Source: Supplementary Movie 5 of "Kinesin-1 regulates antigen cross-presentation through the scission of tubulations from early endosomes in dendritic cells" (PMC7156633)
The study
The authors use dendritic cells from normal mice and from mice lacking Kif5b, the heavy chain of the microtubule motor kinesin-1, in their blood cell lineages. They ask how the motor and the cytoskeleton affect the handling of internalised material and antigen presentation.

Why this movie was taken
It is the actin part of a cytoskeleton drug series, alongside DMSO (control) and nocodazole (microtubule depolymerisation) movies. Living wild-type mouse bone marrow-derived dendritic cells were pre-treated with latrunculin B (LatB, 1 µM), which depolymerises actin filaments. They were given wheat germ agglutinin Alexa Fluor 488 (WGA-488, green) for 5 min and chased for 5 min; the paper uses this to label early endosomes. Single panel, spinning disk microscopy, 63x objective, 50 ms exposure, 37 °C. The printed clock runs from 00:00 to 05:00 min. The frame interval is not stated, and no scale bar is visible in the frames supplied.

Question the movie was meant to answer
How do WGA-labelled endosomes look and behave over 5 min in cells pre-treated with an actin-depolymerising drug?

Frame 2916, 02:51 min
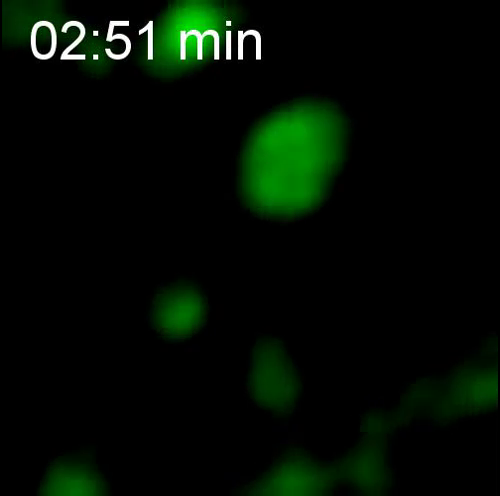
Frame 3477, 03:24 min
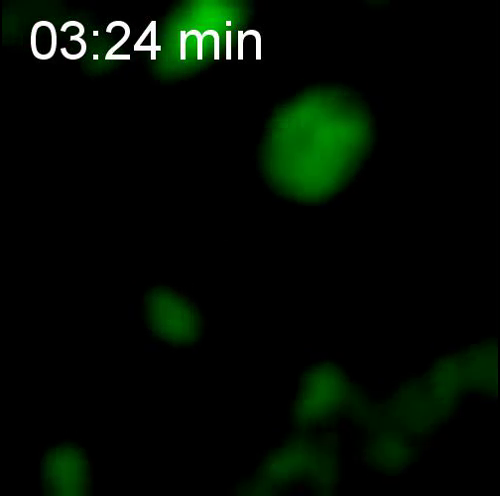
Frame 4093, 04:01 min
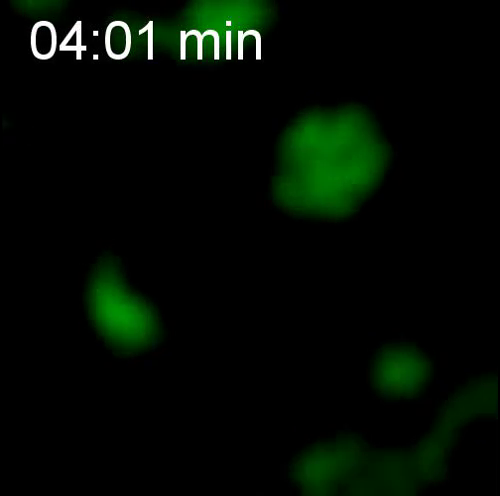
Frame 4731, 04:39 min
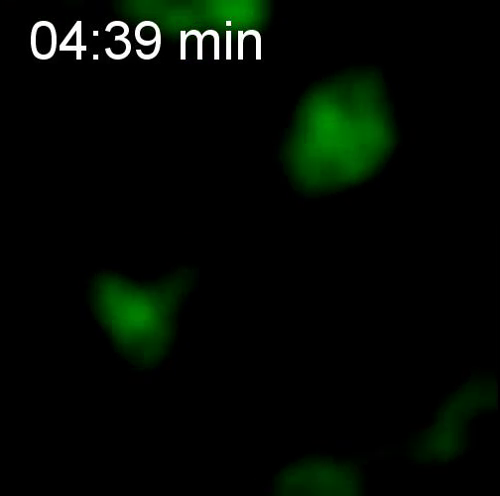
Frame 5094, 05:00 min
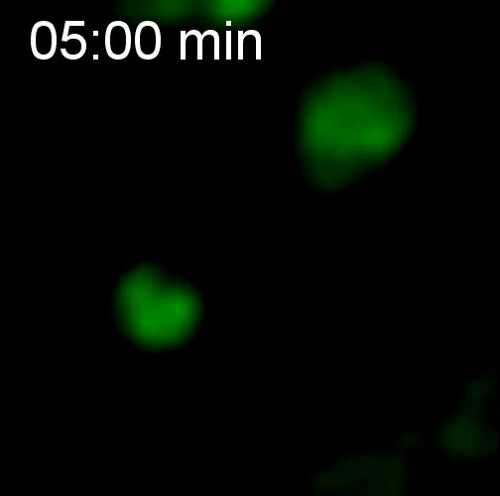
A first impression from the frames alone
Apparent homotypic merger that leaves the vesicle with more WGA than the partner visibly carried. Seen: a dim body approaches, is replaced by a lobe on the vesicle (clear at 03:51), and the lobe is drawn in. The vesicle is then larger and about three times as WGA-rich, although the partner looked too dim to supply this. Its signal halves at 236 s and recovers. Inference: early endosomes fused under LatB, with most of the partner outside the focal plane. Alternatives are a change in depth or two vesicles clustering. This is the best fusion candidate in the movie, and fusion without intact actin is not addressed by the background.

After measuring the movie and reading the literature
Apparent endosome merger with actin filaments disrupted
In one dendritic cell treated with an actin-disrupting drug, a small vesicle is joined once by a second one and stays about two and a half times brighter, but the movie cannot separate fusion from clustering or a change of depth, and this drug was already known to make such vesicles fuse or cluster.

Fusion is not tested here: it needs content mixing or z-stacks, and this is one event in a single-colour movie with no z-stack described.

What is seen is sound. A faint WGA-positive body enters from the lower left at about 228 s, moves toward the small vesicle, and by frame 3907 is replaced by a lobe that is taken in over about 3 s. The vesicle's signal goes from about 1000 to 3000 and its outline from 2,550 to over 5,250 pixels, and both stay raised. Apart from recovery from the blackout at 140-148 s, no other moment in this vesicle's track has a comparable rise in both. The large endosome is steady meanwhile, so no display change explains the rise. The 236 s dip is also there, partly shared with other structures.

The claimed surplus weakens on measurement. The vesicle had risen from 665 to 1793 while the visible partner was still separate. It held 2600-2900 earlier in the movie, faded to about 6% and returned 7-9 fold at the blackout, and came back at half its former level, so depth alone can give changes this large. An object cut by the lower edge had shown up to 1459 before sliding mostly out of view; if it is the partner, which is inferred, the sum nearly balances.

Two peaks reappear in 52% of frames at 265-280 s, as docked vesicles or a slowly relaxing peanut would show; after 284 s the body is compact but brighter again, which a merger at 230 s does not predict. In DMSO, lobed contacts join and part. Lasting contacts occur in 3 of 4 other movies, and surplus signal appears in a few DMSO and WT contacts, by a crude census that missed the index event. I put fusion at 35%, docking 30%, depth change 25%, an unseen extra body 10%.

The source paper reports enlarged endosomes (Supplementary Fig. 12c) and no fragmentation under LatB, and shows this movie in Fig. 7c without comment on the event; Fig. 6 has no LatB. The nearest paper, PMC3098849, filmed early endosomes fusing or clustering in LatB-treated HeLa cells and argued that actin prevents homotypic fusion. PMC8654373 supports that view, and PMC11498936 describes slow peanut-shaped late endosome fusion under cytochalasin D. What remains new is one unproven instance in a dendritic cell, of low interest.

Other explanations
1. Depth change of the first vesicle, dim body incidental (about 25%). For: rise starts before visible contact; the vesicle showed 2600-2900 earlier; blackout swing of 7-9x. Against: the after-event area (5,250-5,760 px) exceeds the typical 4,000-5,000 at equal signal earlier, and the lobe is seen to be absorbed.
2. A further unseen body arriving at the same moment (about 10%). For: left shoulder at 3898 and the later rise. Against: not resolved.
3. Docking or clustering (about 30%, part of the best reading). For: lobes at 265-280 s, lobed contacts in DMSO. Against: compact final form.
4. Whole-field focus step, rescaling or splicing: rejected for the rise (large endosome about 7,100-8,000 through 228-234 s). A partial shared dip at 236 s is not excluded (r=0.55 with the large endosome, 232-246 s).

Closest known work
PMC3098849 (opened; PLoS One 2011, HeLa): nearest. 'Inhibition of actin dynamics induced homotypic fusion of EEs'; live in LatB (5 µg/ml) 'endosomes rapidly fused with each other'. It also says fusion and cluster could not be discriminated at its resolution, and titles Movie S5 'clustering'. Same: LatB, 5 min pulse, live early endosomes. Different: HeLa, transferrin/EGF. Left as new here: only one unproven instance with WGA in a dendritic cell.
PMC8654373 (opened): latrunculin A makes early endosomes larger and fewer; actin proposed as a barrier to homotypic fusion.
PMC11498936 (opened): late endosome fusion under cytochalasin D is rarer and slower with peanut shapes; different organelle, drug and cell.
PMC3380866 (opened): latrunculin A enlarges endosomes and coalesces WASH domains.

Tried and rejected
- Whole-field focus: correlation with the large endosome -0.17 (225-250 s) but 0.55 (232-246 s); with the lower structure +0.61 (225-250 s), which goes partly against my reading.
- Clipped background as sole cause of the surplus: offsets shrink but do not remove it.
- Sliding-window null: favours a distinct event, but blackout recovery gives larger steps, and a 1.75x rise at about 283 s has no area change.
- First merge census missed the index event; the second logged only a small contact at 234.5 s. Among persisting LatB merges it found 0 of 4 with surplus over 1.3x, against 3 of 19 DMSO and 3 of 16 WT. So a surplus is not special to LatB.
- DMSO contacts join and part repeatedly: a joined outline does not prove fusion.
- Tracker gaps at 62-84 and 104-109 s.

